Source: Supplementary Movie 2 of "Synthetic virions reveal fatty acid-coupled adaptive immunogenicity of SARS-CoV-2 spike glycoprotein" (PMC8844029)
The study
The authors build "MiniVs", lipid vesicles about 112 nm across that carry recombinant SARS-CoV-2 spike ectodomains on their surface and contain no viral genome. They use them to study how spike interacts with cells and antibodies, and how free fatty acids affect this.

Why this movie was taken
It is part of the first tests of MiniVs on living cells. Human epithelial MCF-7 cells, which express the receptor ACE2, were incubated with MiniVs and filmed by epifluorescence time-lapse. Magenta is the MiniVs; in the paper's cell experiments they are seen through a fluorescent rhodamine lipid in their membrane. The grey image shows the cells and appears to be transmitted light (not stated). Single panel, no spike-free control shown. 15 frames, with a printed clock from 0 to 28 min, so about 2 min apart if evenly spaced. Scale bar 40 µm. Single MiniVs are below the resolution limit, so spot size is not particle size. The spike variant is not given for this movie.

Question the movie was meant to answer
How do MiniVs behave around the cells during the first half hour of incubation, and do they interact with the cells?

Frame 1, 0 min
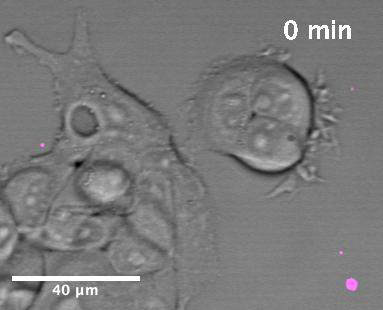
MCF-7 cells grow as cohesive epithelial islands, and here a large island sits beside a small one of about three cells, packed tightly along shared borders with nucleoli visible in their nuclei. Ruffles and short spiky protrusions fringe the small island's free edge, and the large island extends two long processes, so the cells look attached and probably motile. The ring-shaped compartment in the large island may be a vacuole or an intracellular lumen.

The cells carry ACE2, the receptor that spike's receptor-binding domain recognises. MiniVs present spike on a lipid membrane but have no genome, so they can test attachment and perhaps uptake, but not replication.

At 0 min I see no MiniV signal on the cell bodies. Rhodamine-lipid spots lie in the medium, the nearest only a few micrometres from an island edge. The largest, brightest one is probably a cluster, since single MiniVs cannot be resolved, though brightness or defocus could also enlarge it.

A free particle of about 112 nm should diffuse tens of micrometres in two minutes, so a spot that stays with a cell across frames would suggest capture. Without a spike-free control, that would not prove spike–ACE2 binding, and signal over a cell could be on it or inside it.

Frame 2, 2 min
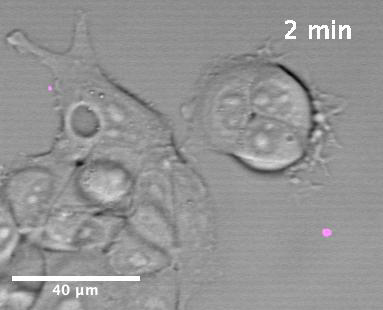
The MiniVs are still exploring the medium, and none is clearly held by a cell yet. No spot keeps its position: two have left view or focus. If the bright spot and the one beside the large island are the same particles as before, each moved about 18 µm in two minutes. The bright spot's identity is uncertain, because it has shrunk from about 4.7 to 3.3 µm across and lost more than half its signal; it could be a different cluster, or the same one nearer focus. Diffusion could carry even a micron-sized cluster that far, but both shifted in roughly the same direction while the cells stayed put, so slow flow in the medium may contribute.

One MiniV spot now lies within about 2 µm of the large island's free edge, near the base of its long processes. This is a candidate encounter; if spike has engaged ACE2 there, the spot should remain with that membrane.

The small island quickly remodels its fringe: the broad protrusion on its lower edge is gone, and the spikes beside it have rearranged. This fits rapid actin turnover, probably routine exploration, since no MiniV signal touches those protrusions.

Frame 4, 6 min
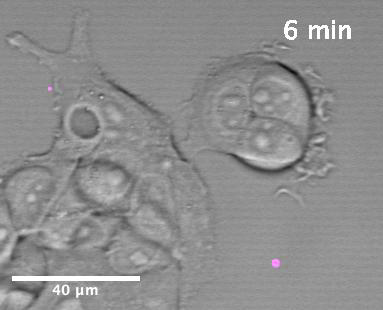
One MiniV spot has now probably been immobilised beside the large island: the candidate near the base of the long processes has stayed within about half a micrometre for four minutes. The bright cluster, if it is the same particle throughout, covers roughly 12 and then 14 µm in successive two-minute steps. It also changes heading, which weakens the earlier idea of steady flow. Another spot comes within about 5 µm of the small island at 4 min, and by 6 min no spot remains there.

Such stillness fits tethering, perhaps by spike binding ACE2 on a thin protrusion. But the spot sits just outside the visible margin, so sticking to the substrate is equally possible.

The small island keeps remodelling its fringe, and a curved ruffle now lies well beyond its thick body, so a thin, barely visible lamella probably extends farther. Facing the large island, a rounded protrusion has given way to a flat sheet that appears to bridge the gap, probably by actin-driven spreading.

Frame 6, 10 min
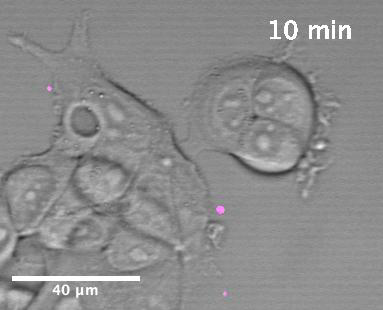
The bright MiniV cluster has now reached the large island's neighbourhood, but it is not yet captured. If it is one particle throughout, it moves about 10 and then 16 µm in successive two-minute steps, turning as it goes, and ends roughly 3 µm outside the visible margin. That is still wandering; staying put from here would suggest attachment. Other spots appear in the medium for a single frame.

The spot near the long processes has held its place for eight minutes, within a fraction of a micrometre. This strengthens the case for immobilisation, though not for ACE2 over the substrate.

The large island raises a ruffle on its free edge by 8 min, and this becomes a broader, folded protrusion by 10 min. It arose while the cluster was still about 10 µm away, so contact with that cluster probably did not trigger it; spontaneous actin-driven ruffling is likelier. The small island's curved ruffle vanishes within two minutes, while its sheet toward the large island persists. Its lower cell also loses a small dark vacuole beside the nucleus: already faint at 6 min, it is gone by 8 min while the nucleolus stays clear. It may have collapsed, released its contents or left the focal plane.

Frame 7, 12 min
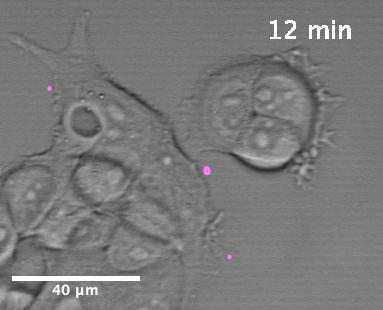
The bright MiniV cluster was not captured at its last stop. If it is the same particle, it travels about 13 µm along the large island's margin into the notch between the islands, ending about 2 µm from the visible edge, beside the bridging sheet. Its proximity at 10 min was therefore a passing encounter, or a bond too weak to last. The fainter spot, if also one particle, shifts about 11 µm in a similar direction while the cells stay put, so my earlier doubt about flow was too strong: intermittent flow may add to diffusion.

The spot near the long processes keeps its place for a tenth minute. It resists whatever moves the others, which fits anchoring to thin membrane or to substrate.

The small island retracts its longest lower protrusion into a compact, knobby cluster, while a ruffle rises where a thin spike stood on its upper edge. The large island's folded protrusion thins into a spiky ruffle. No MiniV signal touches these sites, so ongoing actin turnover is the likelier cause.

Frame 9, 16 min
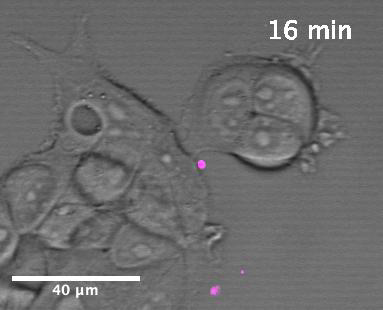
The bright MiniV cluster is now lingering at the cell surface. If it is one particle, it moves about 6 µm onto the edge of the bridging sheet by 14 min, then about 5 µm back to the large island's margin by 16 min. Those steps are shorter than the earlier 10–16 µm ones. Weak, breakable contacts, possibly spike–ACE2, could slow it, but so could confinement in the notch between the islands. It overlaps a cell edge at both times without holding one site, so firm attachment remains unproven.

Two more MiniV spots have arrived by 16 min below the large island's ruffle, where its thin skirt fades into the medium. One is almost as bright as the cluster, so brightness alone cannot identify a particle; the cluster's track rests on its short steps.

The spot near the long processes holds until 14 min but is gone by 16 min, so its anchoring was not demonstrably permanent. It did not dim beforehand and the cluster stays bright, so gradual bleaching or a general loss of focus is unlikely. Detachment is the likelier cause, although a local move out of focus is possible; uptake alone should not abolish a rhodamine-lipid signal.

The large island's ruffle splays into spikes, then folds up again, while the small island builds a knobby protrusion and thin upper spikes. None touches visible MiniVs, which again fits spontaneous actin turnover.

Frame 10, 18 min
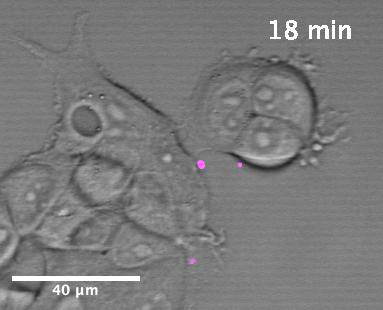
The bright MiniV cluster has now probably attached to the large island's margin in the notch. It keeps its place within a fraction of a micrometre for two minutes, after steps of 5–16 µm. Mere confinement in the notch should still allow micrometre-scale wandering, so that explanation weakens. Several spike–ACE2 bonds could together hold a cluster this firmly; in other work a single spike trimer forms up to three bonds with ACE2 (PMC9789309). Nonspecific adhesion would look the same, and one still interval needs confirming. The medium has not simply gone still, because both spots seen below the ruffle at 16 min have left their positions. One spot now lies about 11 µm from where the brighter of them was, apparently over the large island's thin lower skirt. It carries only about a third of that spot's signal, so it may be a different particle, and it could be floating above the cell.

Another MiniV spot appears at the small island's lower edge. This is the first visible contact with that island's thick body, not yet a demonstrated capture.

The small island splays its knobby protrusion into thin fingers, while its upper spikes shorten into knobs. The large island's ruffle flattens and extends thin spikes. None touches a MiniV spot, so spontaneous actin turnover remains likeliest.

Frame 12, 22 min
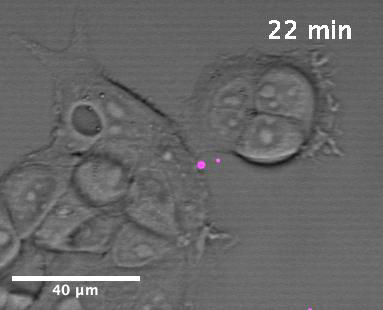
The large island now appears to hold the bright MiniV cluster firmly: it has stayed at the notch margin, within a fraction of a micrometre, for six minutes. A fainter MiniV spot provides a useful comparison. If it is one particle, it leaves the small island's edge by about 10 µm, then returns roughly 15 µm to within about 5 µm of the cluster. Transport through the notch therefore continues, so still medium or confinement no longer explains the cluster's arrest. Multivalent spike–ACE2 binding is plausible, but nonspecific adhesion to membrane or underlying substrate remains possible. The cluster has not moved inward, so there is no sign of uptake and transport.

The small island's contact at 18 min was transient, as probably was the other spot's approach to the large island, since no spot remains there by 20 min.

The small island replaces its long fingers with shorter spikes and ruffles along its outer flank, though a slight focus change may help reveal them. The large island's ruffle thickens, then splays again, continuing its MiniV-independent remodelling.

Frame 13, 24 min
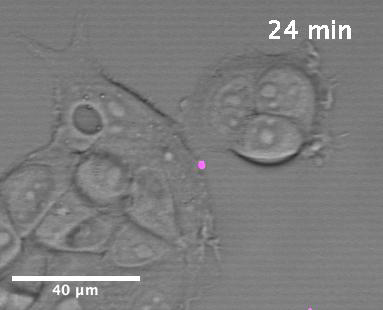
The large island keeps its hold on the bright MiniV cluster, which has now stayed at the notch margin for eight minutes with no inward movement. The fainter spot beside it is gone. The cluster has not brightened, so nothing suggests that the fainter particle joined it; drifting away or leaving focus is likelier.

A spot at the lower limit of the view, away from any visible cell, also keeps its place over these two minutes. It is only partly in view, but if it is one particle, MiniVs can stick to the substrate without cells. That strengthens nonspecific adhesion as an alternative to spike–ACE2 binding for the cluster.

The small island gathers its lower spikes into a compact ruffle, with a thin fibre projecting outward, and raises a small knob on its flank facing the large island. The large island's ruffle draws back into a tuft of short spikes. No visible MiniVs touch these sites, so actin turnover still appears independent of them.

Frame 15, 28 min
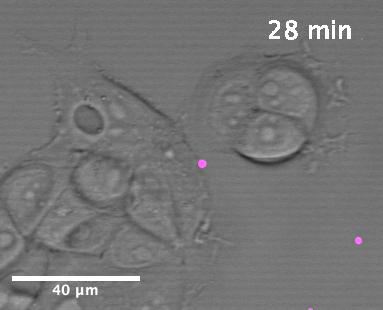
The large island keeps the bright MiniV cluster to the end of the movie: it has held within about a third of a micrometre at the notch margin for 12 minutes. Meanwhile the stretch of island edge just above it creeps on toward the small island, by about 1 µm in these four minutes and about 4 µm since the start, while the edge just below stays put. The cluster therefore does not ride with the advancing edge; it could be anchored to the still edge or to the substrate. The spot at the lower limit of the view has now stayed put for six minutes away from visible cells, making substrate sticking a stronger rival to multivalent spike–ACE2 binding. A bright new spot with a dim companion appears at 26 min far from either island; by 28 min the companion is gone and the bright one has shifted about 3.5 µm if it is one particle, so not all MiniVs are fixed. Overall, the movie supports rare, persistent association at a cell edge, but shows neither receptor specificity nor uptake.

The small island rounds its lower ruffle into a loop, then reduces it to faint spikes. The contact between its two thick cells straightens, perhaps as tension rebalances, although the focus also seems to shift. The large island's ruffle folds and extends a thin spike, still without visible MiniV contact.

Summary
MCF-7 cells carry ACE2, the receptor for the spike that MiniVs display, so MiniVs can attach without any viral replication. Between 0 and 16 min MiniV spots mostly moved through the medium, probably by diffusion with intermittent flow. One spot stayed just outside the large island, near its long processes, from about 2 to 14 min and was gone by 16 min without dimming first, so it probably detached. The brightest spot, probably a cluster, took steps of roughly 5–18 µm if it was one particle; its size and signal fell sharply after 0 min, and a similarly bright spot appeared elsewhere at 16 min, so its identity is not certain. It lingered around the notch between the islands from 12 min, then held one place at the large island's margin from 16 to 28 min. Several spike–ACE2 bonds acting together could explain this, but so could nonspecific adhesion. The small island's body was touched only briefly, at 18 min. Meanwhile, the cells rebuilt ruffles and spikes within minutes, probably through actin turnover, and mostly without visible MiniVs nearby. The islands kept their overall arrangement, but the large island's edge above the notch crept about 4 µm toward the small island, and the small island's lower flank drew in by about 3 µm.

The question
The movie answers this partly. MiniVs mostly wander near the cells, with passing encounters and rare lasting association. The best evidence is the cluster held at the large island's margin from 16 to 28 min, while other spots came and went (16, 22 and 28 min). This supports interaction with a cell edge, but not its mechanism. The cluster did not follow the edge advancing just above it, and a spot away from visible cells also stayed put from 22 to 28 min, so substrate sticking is a real alternative; there is no spike-free control. Spike could also bind membrane without ACE2: in later work, MiniVs with Omicron spike were retained more than Alpha MiniVs even on cells lacking surface ACE2 (PMC10722588). The cluster did not move inward, so uptake is not shown. Few spots are seen, and unresolved or dim MiniVs could be missed.

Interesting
1. The small island ruffles mainly on its outer flank, while a smoother sheet faces the large island. Contact between islands may locally suppress protrusion, as in contact inhibition of locomotion; in neural crest cells, N-cadherin contacts inhibit protrusion and Rac1 there and promote both at the free edge (PMC2913244). The asymmetry is fairly clear, the cause here a guess. Compare isolated and neighbouring islands with live F-actin and Rac reporters.

2. The large island's long processes fade between 0 and 28 min without clearly shortening. Up to 22 min they lose about a third of their contrast while the cell bodies keep theirs, so they may be thinning or flattening. Focus drift could still affect thin structures first, and the whole image softens from 24 min, so confidence is low to moderate. Image a membrane label in three dimensions, with and without MiniVs.

3. The ring-shaped compartment persists and stays slightly oval, about 1.2 times longer than wide, while its long axis tilts by roughly 20°. It could be a vacuole or an epithelial lumen turned by changing tension. The tilt is moderately sure, its identity unknown. Stain for apical markers such as ezrin and for LAMP1, and follow a fluid-phase dye.

